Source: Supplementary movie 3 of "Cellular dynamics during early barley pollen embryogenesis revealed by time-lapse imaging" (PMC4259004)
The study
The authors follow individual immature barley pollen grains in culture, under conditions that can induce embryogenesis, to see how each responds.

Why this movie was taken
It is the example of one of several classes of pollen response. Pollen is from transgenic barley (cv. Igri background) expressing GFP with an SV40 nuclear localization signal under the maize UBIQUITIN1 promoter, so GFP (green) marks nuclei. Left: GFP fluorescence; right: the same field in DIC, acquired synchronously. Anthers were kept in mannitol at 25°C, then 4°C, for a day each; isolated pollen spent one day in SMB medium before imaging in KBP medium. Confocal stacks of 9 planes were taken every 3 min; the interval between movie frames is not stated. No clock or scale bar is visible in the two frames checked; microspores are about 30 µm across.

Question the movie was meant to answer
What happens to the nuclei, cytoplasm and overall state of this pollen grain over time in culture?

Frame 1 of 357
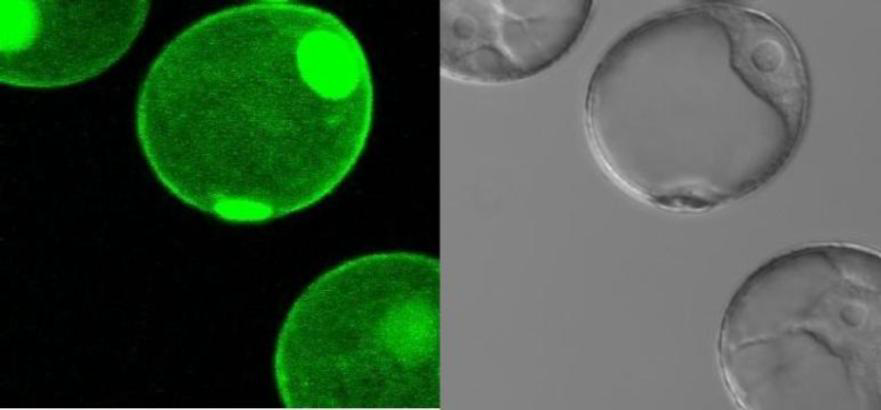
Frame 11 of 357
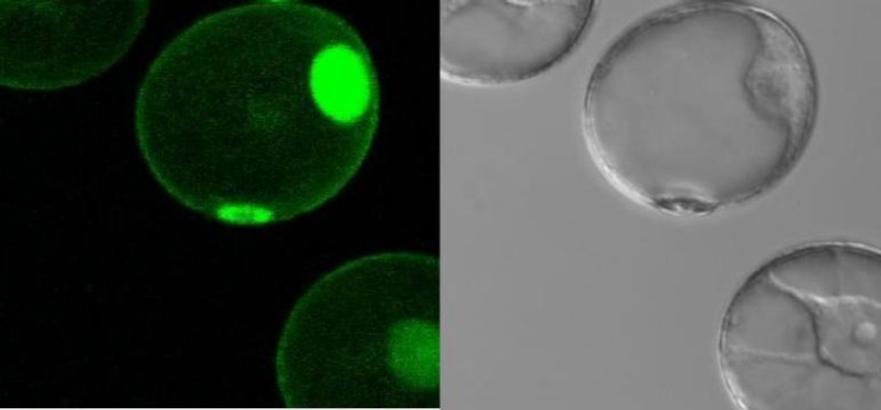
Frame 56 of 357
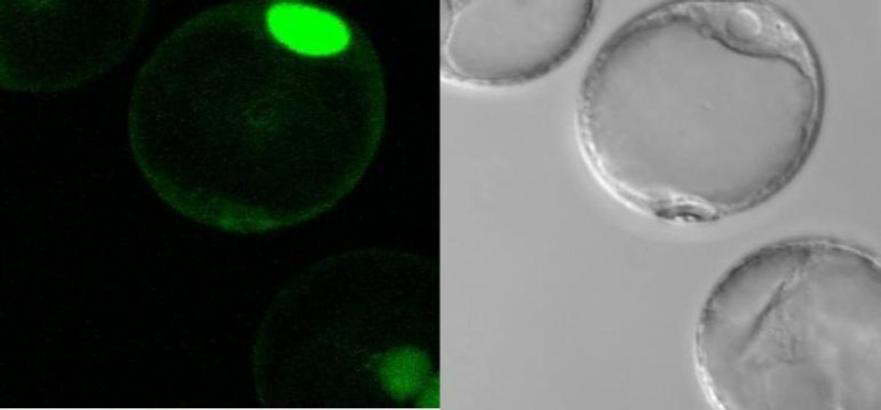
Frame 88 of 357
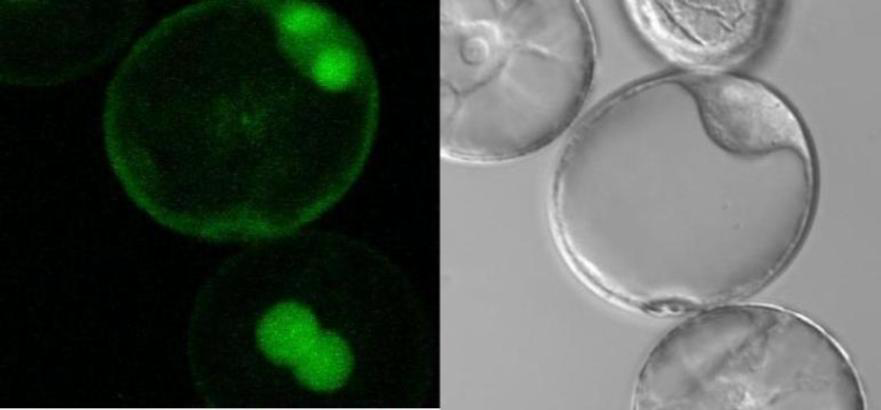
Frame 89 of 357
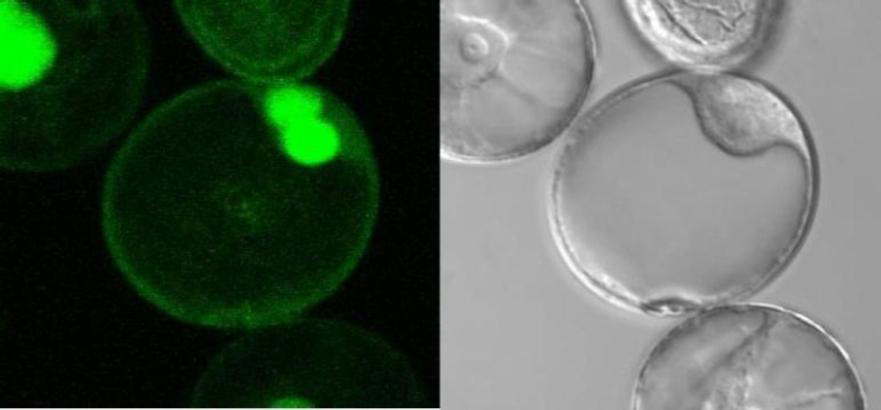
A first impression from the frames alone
Wall stretches about 1.5-fold in width, then recoils almost exactly to its starting size and looks thick again. Seen: by rough contact-sheet measurement, GFP outline width rises by about half from frame 1 to frame 275. It returns to about the starting width by frame 295, and DIC width ends at or slightly below its start. The wall also looks thicker after collapse than when swollen. Inference: most of the enlargement was reversible elastic strain carried by turgor, not permanent growth. If isotropic, volume would have risen more than threefold before failure. Such extensibility in a sporopollenin-coated wall deserves measurement.

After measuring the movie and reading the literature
Swollen pollen shells shrink by a third at death
In four cultured barley pollen grains that swelled and then collapsed, the outer shell shrank suddenly, by about a third of its diameter in the three that could be measured; this suggests that pressure had held the shell stretched, but does not show that the earlier enlargement was stretching rather than growth.

What cannot be settled here comes first: turgor, 3D volume and wall layers were not recorded, so the cause of the recoil is inferred. The claim that grains return to their starting size holds for only one of the three grains I could measure.

What is seen is clear. The main grain enlarges for 275 frames from 233 to 346 px, then falls within a few frames to 239 px, and is 229 px at frame 295: half as wide again, then 98% of its start. Transmitted-light panel readings agree. Neighbours keep their scale, so the microscope did not zoom. The outline stays smooth, with no fold seen in projection. At frame 276 one channel is already shrunken while the other shows the full-sized grain. The "thick wall" afterwards is mainly the gap left by the shrinking cell body; thickening was not measured.

Sudden shrinkage was seen in all four collapsing grains found, in three movies. In Video1 the bicellular grain drops from 247 to 180 px in one frame beside expelled contents and settles at 163 px. Its neighbour falls from about 222 to 139 px. A grain in Video2 also collapses, beside an embryo that stays 221 px, but too little is visible to give a final size; a ratio I quoted earlier is withdrawn. Central grains in Videos 4 and 5 survive without recoil.

Loss of turgor from a stretched wall is the best explanation. The first reader's larger step does not follow. The Video1 grains end at 0.89 and 0.76 of their start, so matching the start is a coincidence of the main grain. The starting size was already pressurised and is not a rest length. Three grains end at 0.63-0.66 of peak, one from a partial arc with a lower late value; that fits either a fixed bursting stretch or real growth under constant strain. The paper's mention of 60 um grains leans toward some growth. A threefold volume change assumes isotropy, which is untested.

The source reports both enlargement and shrinkage at death but, in what I read, no measured recoil. Its Supplementary Figures 1-2 could not be displayed. The nearest opened method paper finds log strains of 0.05-0.08 in tobacco cells, against about 0.43 here. A paper titled "The elasticity of the exine" is known to me only as a citation. What remains new is the size of the recoil in a few grains: a new case of a known kind. Graded osmotic deflation of living grains would decide.

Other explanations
1. Substantial permanent growth, with a large elastic strain on top. For: three grains enlarged 1.22-1.49-fold end at 0.63-0.66 of peak; 60 um grains in the text. Against: a fixed bursting stretch from a fixed relaxed size predicts the same; the 1.49-fold grain ended slightly below its start. About 65%, as an account of the enlargement, not of the recoil.
2. Zoom, splice or focus artefact. Against: neighbours keep scale; frames 276-277 catch partial collapse. Under 3%.
3. Flattened disc rather than inflated sphere. Not excluded; only projections exist. Methods say z-spacing was raised 1.5-4 um with expansion, indirect evidence against. About 10%.
4. Buckled or folded wall. Against: convex outline, aspect ratio 1.12 to 1.19 in the main grain. Folding at the top or bottom is possible, and the Video1 grain has a flattened corner after collapse. About 10%.
5. Chemical or drying-like wall contraction after death. For: slow tail. Against: the main drop takes 1-3 frames. Minor part.

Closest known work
PMC4259004 (source, opened): swelling and shrinkage at death, stated but not quantified. Left as new: size of the recoil, its speed, and that it does not generally end at the starting size.
PMC4449541 (opened): nearest in method; elastic strain in tobacco BY-2 cells by removing turgor. Mean log strain 0.048-0.082, against about 0.43 here; by plasmolysis, not death.
PMC4908411 (opened): calls the thin maize pollen coating "elastic"; extraction shrinks grains from 80 to 64 um, chemically. It cites Rowley & Skvarla 2000, "The elasticity of the exine" (Grana), which I could not open and which may already cover the principle.
PMC9499166 (abstract only): reversible elastic deformation of motor cells.

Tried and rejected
First outline fits failed or locked onto nuclei. DIC ellipse fits failed after collapse. The Video2 grain was re-fitted with overlays: before collapse 273 px, stable (270-273 at frame 239); after it 171-226 px depending on threshold and frame (frames 240-260), so end/peak could be 0.63-0.83. Width on one fixed row fell from 261 to 177 px between frames 239 and 240 (0.68), but that row crosses a different part of the grain. My earlier "about 0.65" for this grain is withdrawn. Video1 lower-left arc fits failed at frames 80, 120, 234, 300; after collapse its usable values are 137-142 px, with 128 px at frame 340 (0.58), from only 36 points. Video1 top neighbour fits failed. A dead grain in Video5 is about 147 px tall against 175 px for a live one; its history is unknown.

